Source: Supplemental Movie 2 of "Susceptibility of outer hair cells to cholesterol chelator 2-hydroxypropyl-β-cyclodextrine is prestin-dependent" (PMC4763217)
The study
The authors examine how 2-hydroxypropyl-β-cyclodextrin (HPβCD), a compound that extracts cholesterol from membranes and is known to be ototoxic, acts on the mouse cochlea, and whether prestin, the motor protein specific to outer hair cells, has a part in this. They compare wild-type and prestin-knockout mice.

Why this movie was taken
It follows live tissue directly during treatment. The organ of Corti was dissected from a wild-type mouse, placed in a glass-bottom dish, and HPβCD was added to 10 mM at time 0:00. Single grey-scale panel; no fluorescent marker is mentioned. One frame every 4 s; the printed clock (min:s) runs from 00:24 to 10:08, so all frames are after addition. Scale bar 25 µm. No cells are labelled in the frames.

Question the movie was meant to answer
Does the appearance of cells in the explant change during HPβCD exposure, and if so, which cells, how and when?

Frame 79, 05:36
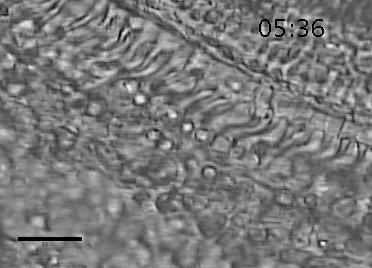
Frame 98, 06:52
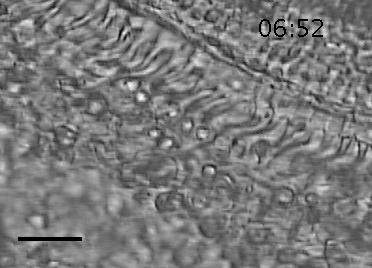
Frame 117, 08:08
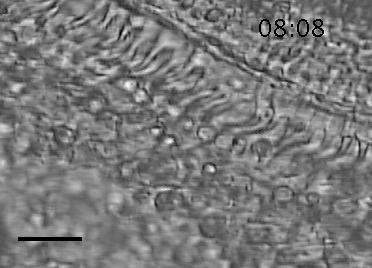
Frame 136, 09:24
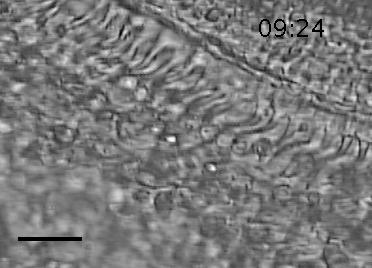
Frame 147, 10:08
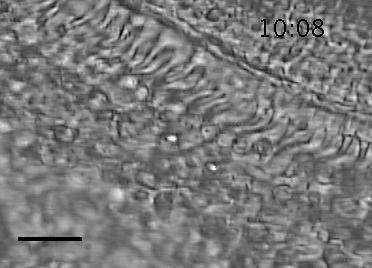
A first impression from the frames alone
Presumed outer hair cells fail one at a time in abrupt steps, while the surrounding tissue stays in place. Frames: from 6:52 single dense profiles spread, pale or lose their bright core within about 4-12 s, each at its own moment, and do not recover by 10:08. At 9:16-9:24 one of two dense cells behind the first row fails while its neighbour about 6 µm away keeps its core. The pillar rods and the tissue on the presumed inner hair cell side show no matching steps. Inference: a threshold event in each cell, most likely rupture of the plasma membrane after cholesterol loss, and in this field largely confined to the outer hair cell zone. Established: HPβCD extracts membrane cholesterol and is toxic to outer hair cells. Lysis within minutes in a whole explant would mean the drug acts directly on these cells, before any slow death programme. Cell identity, leakage and cholesterol are not measured, and there is no untreated control.

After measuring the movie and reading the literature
Outer hair cells rupture one by one
In a mouse hearing organ bathed in a cholesterol-removing drug, five of eight followed round profiles, presumed outer hair cells, changed abruptly at different moments, an event the source paper already reports as "rupture".

The tests that would establish rupture cannot be run here: there is no vehicle movie, no dye, no z-stack and no cell marker. What can be tested is whether single profiles really change abruptly, each at its own time.

They do, in five of eight profiles chosen by eye. The steps fall at about 7:20, 7:32, 7:44, 8:00 and 9:24, take one to three frames, and do not reverse by 10:08. In four of the five the surrounding ring stays near its usual level and just as sharp while the core jumps, which argues against a focus shift or compression fault across the area. The fifth, the profile that pales at 9:24, has a surround that changes as well, although its neighbour 6.4 µm away keeps its core.

A second test used blobs picked automatically. In wild type none of 76 on the presumed inner hair cell side stepped, against 8 of 51 beside the pillars and 8 of 70 in the outer hair cell zone. But 5 of 25 beyond that zone also stepped, so the inner side is spared while strict confinement to outer hair cells is not shown. In the knockout, 4 of 139 stepped in the two matching zones, and three of those lie on moving granules. That is one explant of each genotype.

Other results went against the first description. One profile fades slowly and two only condense. Core area clearly grows at the step in three of five. Steps also occur before 6:52. Four of five steppers shrink beforehand, but one grows.

The best explanation is sudden permeabilisation or rupture of single outer hair cells, about 70% likely. The staggered local steps are seen; rupture, cholesterol loss as the cause and cell identity are untested or rest on the authors' labels. Movement in depth remains open for the paling profile, and decline of the explant remains open in general. An isolated wild-type cell at 1 mM also loses its crisp outline.

The paper already reports this. It says that in this movie outer hair cell nuclei suddenly, within one 4 s frame, increase in size and then shrink. It calls this rupture, marks about twelve cells in Fig 5b and three in the knockout, and infers rapid membrane disruption. Its supplement names the movie as wild type, and Fig 1 shows condensed nuclei in vivo at eight hours. The nearest other paper I opened, PMC8181405, repeats the rupture claim.

What is left is event times and a possible slow condensation before some steps, in a handful of profiles. I score it low, as a mostly correct reading of a reported result.

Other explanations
1. Cell or nucleus moves out of the focal plane (about 15%; open for e). For: single plane, isolated cells shorten, e pales with its ring changing 6.8 times. Against: ring quiet and equally sharp in a, a2, b, d; core enlarges clearly in 3 of 5.
2. Decline of the dissected explant whatever the drug (about 20% as a contributor; not exclusive of rupture). For: no vehicle. Against: knockout explant at the same dose shows few events, but it is one explant with different optical contrast and possibly another focal level.
3. Registration, compression or frame artefact (under 3%). Against: no duplicates, steps not simultaneous, ring test.
4. Apoptosis or another slow programme (about 5%). For: condensation before the step; PMC8181405 cites caspase-8 death in organotypic culture. Against: steps take seconds, minutes after addition.

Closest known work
PMC4763217 (source, opened): same movie, same events, same inference of rapid membrane disruption. Left as new: event times and slow condensation before some steps.
PMC8181405 (opened in passages): says cyclodextrin often kills isolated outer hair cells by membrane rupture (citing the source and Rajagopalan 2007), and that organotypic cultures show caspase-8 apoptosis; no single-cell timing found.
PMC5676048 (review, opened in passages): discusses OHC sensitivity at 10 mM and membrane integrity.
PMC5383289 (opened in passages): acute guinea pig perfusion, function changing within minutes; histology on fixed tissue.
PMC6151916 (opened by keyword): non-motile prestin mutant remains vulnerable; no explant rupture found.
PMC3532434 (title and abstract opening only): hair cell death in vivo.

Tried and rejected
Whole-field step detector: 39 sharp hits in wild type and 9 in knockout to f147, mixed with a jolt near f52, debris and moving granules; not a cell count. Tile test with a 0.5 threshold was uninformative because my visible positives peak at 0.16-0.34; its medians were 0.03 inner, 0.08 pillar, 0.09-0.10 outer. The blob test replaced it: it recovers a, b, d, and a hit beside e, but not a2. Matching Fig 5b asterisks to profiles was by eye only and is not relied on. My earlier statement that four of five enlarge is withdrawn: three do clearly.

